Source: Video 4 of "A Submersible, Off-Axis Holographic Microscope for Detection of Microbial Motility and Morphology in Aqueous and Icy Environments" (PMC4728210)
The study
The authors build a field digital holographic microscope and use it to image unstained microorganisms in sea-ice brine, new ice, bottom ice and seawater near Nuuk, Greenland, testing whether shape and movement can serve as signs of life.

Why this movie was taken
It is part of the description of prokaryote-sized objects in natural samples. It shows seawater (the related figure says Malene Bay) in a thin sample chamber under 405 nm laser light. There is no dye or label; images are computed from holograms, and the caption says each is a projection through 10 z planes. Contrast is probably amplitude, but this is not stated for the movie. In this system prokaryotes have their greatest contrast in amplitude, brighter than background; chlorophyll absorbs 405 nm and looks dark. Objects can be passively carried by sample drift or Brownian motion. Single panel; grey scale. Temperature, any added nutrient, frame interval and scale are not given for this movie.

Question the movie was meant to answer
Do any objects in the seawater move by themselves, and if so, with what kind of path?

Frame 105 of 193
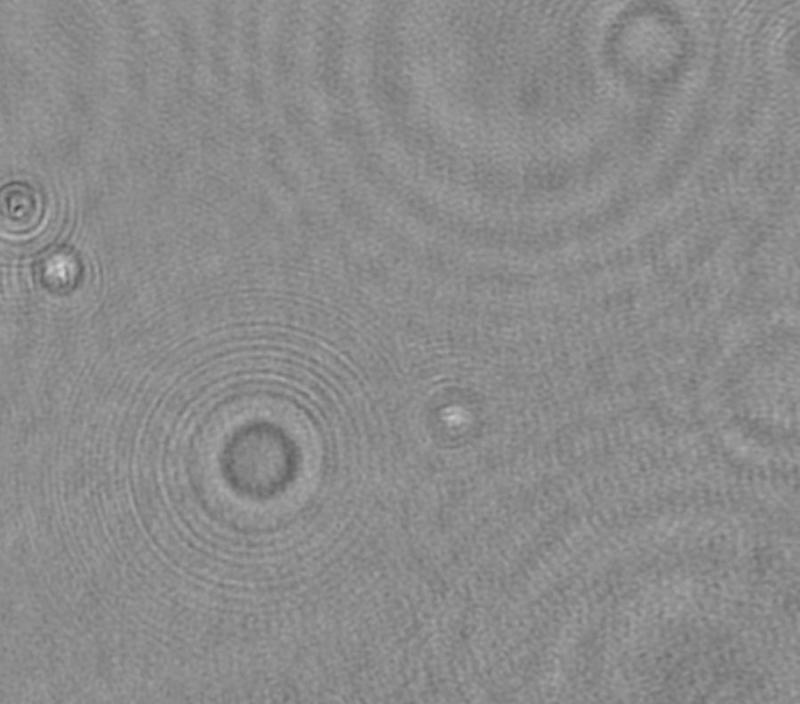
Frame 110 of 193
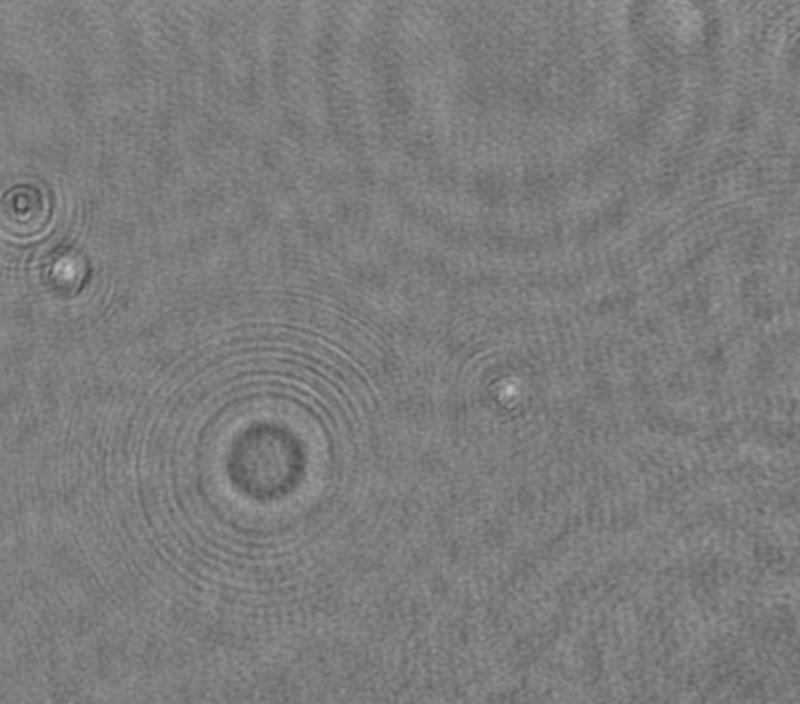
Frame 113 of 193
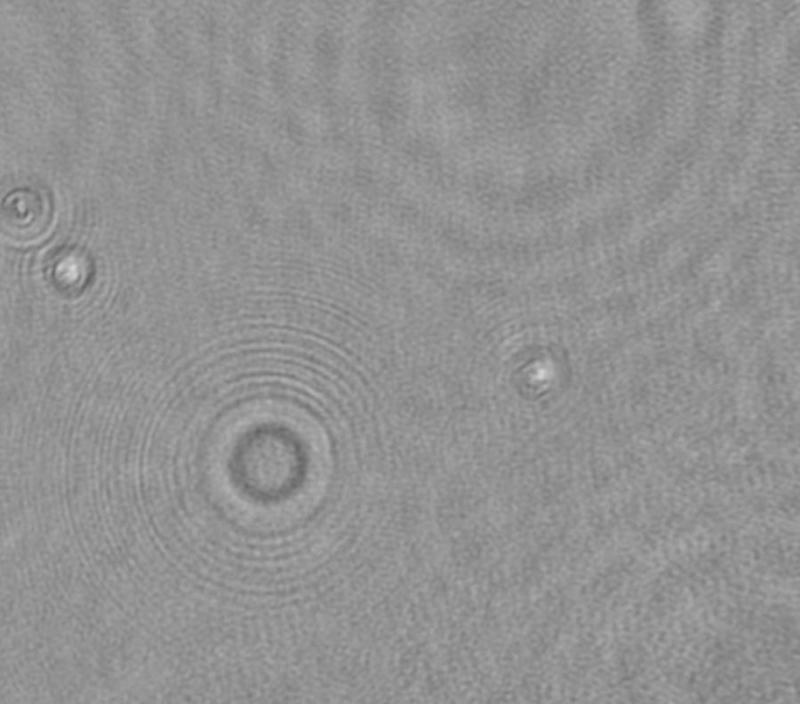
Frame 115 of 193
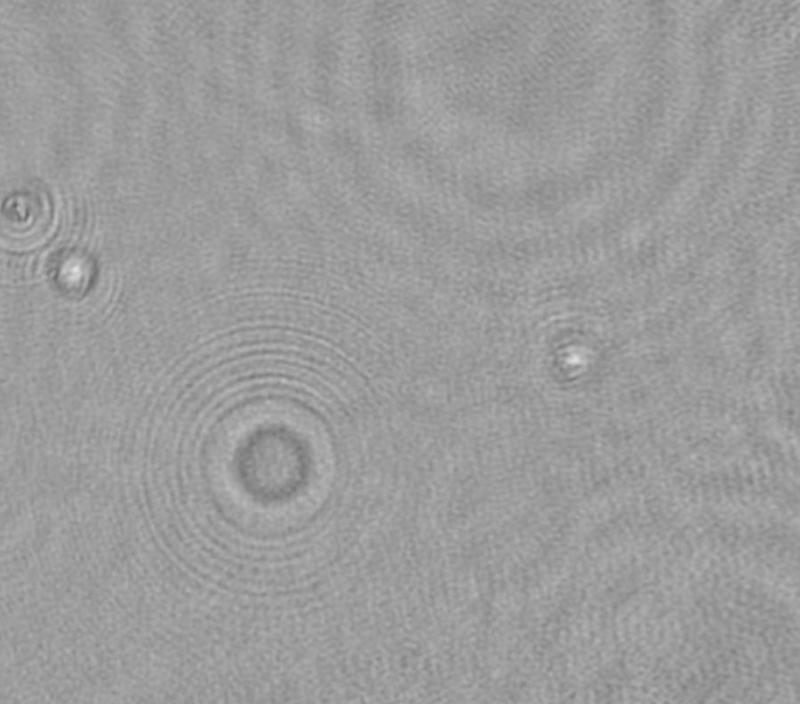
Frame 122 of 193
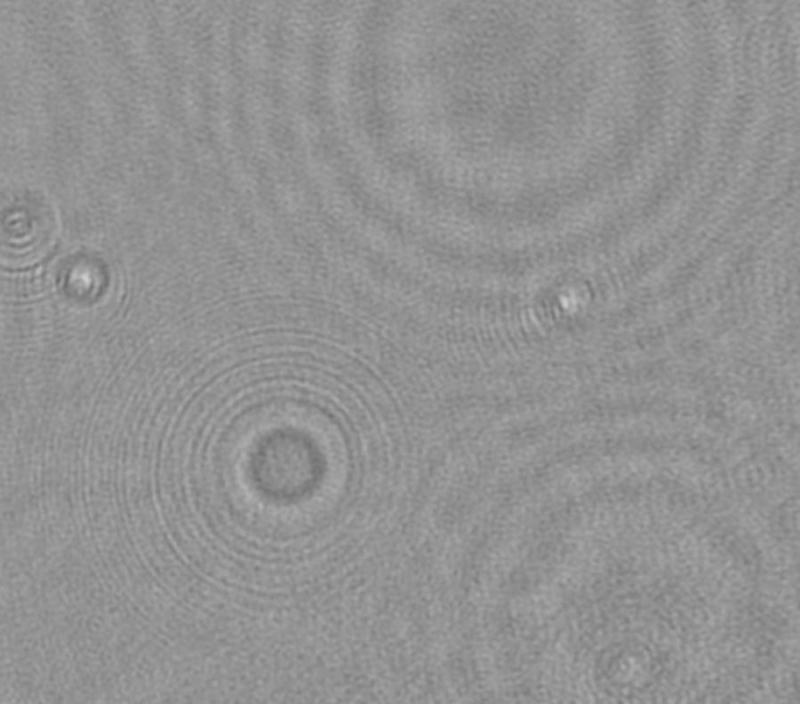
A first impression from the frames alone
The dark object arcs around its bright neighbour, then holds a fixed offset. Seen: in the neighbour's frame of reference, the dark object does more than cross the drift. It starts ahead and to one side of the neighbour, falls back while separation grows (about 105-143), sweeps around the trailing side (about 143-171), then stays at almost constant distance and bearing to the end. Total change of bearing is roughly a quarter turn or more. The bright neighbour keeps its slow course throughout. Inference: candidates are a slow swimmer that makes an excursion and stops, or two objects linked by transparent exopolymer that limits their separation. Settling through sheared flow until it reaches a new layer could also do this. An abrupt end to the fast phase is hard to get from steady settling alone. The object also becomes a compact dark core during the fast phase, so a depth change is likely too.

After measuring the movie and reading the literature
Stop-and-go swimmer lingering near a drifting particle
One small object in a Greenland seawater sample, dark in later frames, moves in bursts in changing directions and drifts with the water between them; it stays near a drifting bright particle for most of the recording, but no more than chance would allow, and shows no sign of being tied to it.

Two tests the interpretation needs cannot be run on these files: a depth track and a killed control. A third, whether the object stays near its neighbour more than chance allows, was run and did not support attraction: 10% of surrogates with random burst headings stayed as close for as long. What follows concerns one object in one recording.

The dark object does move relative to its bright neighbour, but it neither orbits it nor settles for good. In S4 its bearing turns by about 100 degrees, its separation grows from 79 to 122 pixels and falls to about 107, and in frames 173-193 it keeps station with the neighbour to about one pixel. The first reader missed that it travels upstream in frames 111-140. Its path is better described as two straight runs than as a circle.

S7 proved to be the same recording, wider and longer: S4 matches one fixed place in it at 5 of 5 frames tested, and a mismatched frame does not. There the object comes in, rests beside the neighbour at frames 10-41, leaves, turns, returns, slows at 104-118, makes the reported arc, rests at 172-195, shifts, rests at 209-257, and leaves again. Three of these four slow spells hold at thresholds of 0.45 and above; that at 104-118 is weak. Relative to a distant third object they are less distinct, because drift varies across the field. All three passive pairs stay below 0.75 pixel per frame, which the dark object exceeds in about half of the frames.

A swimmer that stops and goes, perhaps a small flagellate, fits best. Steady sinking cannot reverse direction repeatedly, and a fixed tether does not fit separations of 17, 29, 36 and 32 pixels, an excursion to 64 and a final departure. A slack thread, or flow at an unmeasured depth, remains possible. Defocus rings level off near the lateral stop, which suggests that depth motion ends too. Darkness alone does not prove chlorophyll, as the object is bright early and dark later. No second case was found; the one S2 eukaryote tracked does not pause.

The paper prints the trail in Fig 7E and apparently in Fig 8E without comment. Run-stop motility is known in a marine flagellate alga (PMC7616082), so this is a new case of a known kind. A useful by-product: one recording carries two labels, seawater for 60 s and broth-amended seawater at +4 C for 30 s, which leaves speeds (about 4.5 to 14 um/s) and the growth condition uncertain.

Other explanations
Attraction or foraging at the neighbour (a kind of active swimming): about 12%. For: approach at f1-9, return at f72-103, 73% of frames within 40 S7 px. Against: with the same episodes and random headings from the third episode on, 10% of 5000 surrogates dwell as much and 17% have as small a mean separation, so chance is not excluded; axial distance unknown; it leaves at the end.
Passive object in flow or convection at another depth: about 10%. For: drift differs between objects and no z track exists. Against: burst speed to 2.32 px/frame, against 0.74 for the fastest passive pair; several changes of direction; returns to local drift.
Exopolymer tether: about 5%. For: long co-drift, near-zero relative velocity in 2 of 4 slow spells (0.04, 0.02 px/frame). Against: separations of 17, 29, 36, 32 px in the four, excursion to 64 and a rise to about 59 at the end; no pull on the neighbour; relative motion of 0.34 and 0.08 px/frame in the other two. A slack thread is not excluded.
Settling through sheared flow: about 3%. Against: repeated in-plane reversals.
Attachment to glass at each stop: unlikely, because it drifts during rests, unless the neighbour is attached too and the image drifts.
Tracking or projection artefact: lateral motion is visible by eye in both renderings, with duplicates removed; the two renderings are one recording, so not independent.

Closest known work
PMC7616082 (opened): Pyramimonas octopus, a marine octoflagellate alga, has run-stop-shock motility, with runs of order 1 s and quiescent stops of order 10 s (233 cells). Same: rests, then moves on new headings. Differs: flagella resolved, species known, no drifting partner; bursts here last about 9 to 60 frames, probably several seconds for the longer ones. Left as new: only that one unidentified object in this Greenland sample does something similar.
PMC4728210 (source, opened): slow spherical photosynthetic eukaryotes at about 5 um/s and reversals (Fig 6H); prokaryote tracking a larger organism (Fig 8C). No rests described.
PMC12173485 (abstract opening only): run-reverse marine bacteria and small food sources; a lead.
PMC5215566 (abstract opening only): swimming and feeding of mixotrophic biflagellates; a lead.

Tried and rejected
Orbit centred on the neighbour: two-run fit better. Offset as drift shared by all: the ring moves differently in f173-193. Permanent hold: it leaves in S7. Attraction: surrogate test not significant. Fixed tether: separations vary. A fourth clear rest at f104-118: threshold-dependent, 0.34 px/frame. First tracker jumped to the neighbour and was replaced. Chlorophyll from darkness: not accepted. Duplicates and brightness changes as cause: rejected.

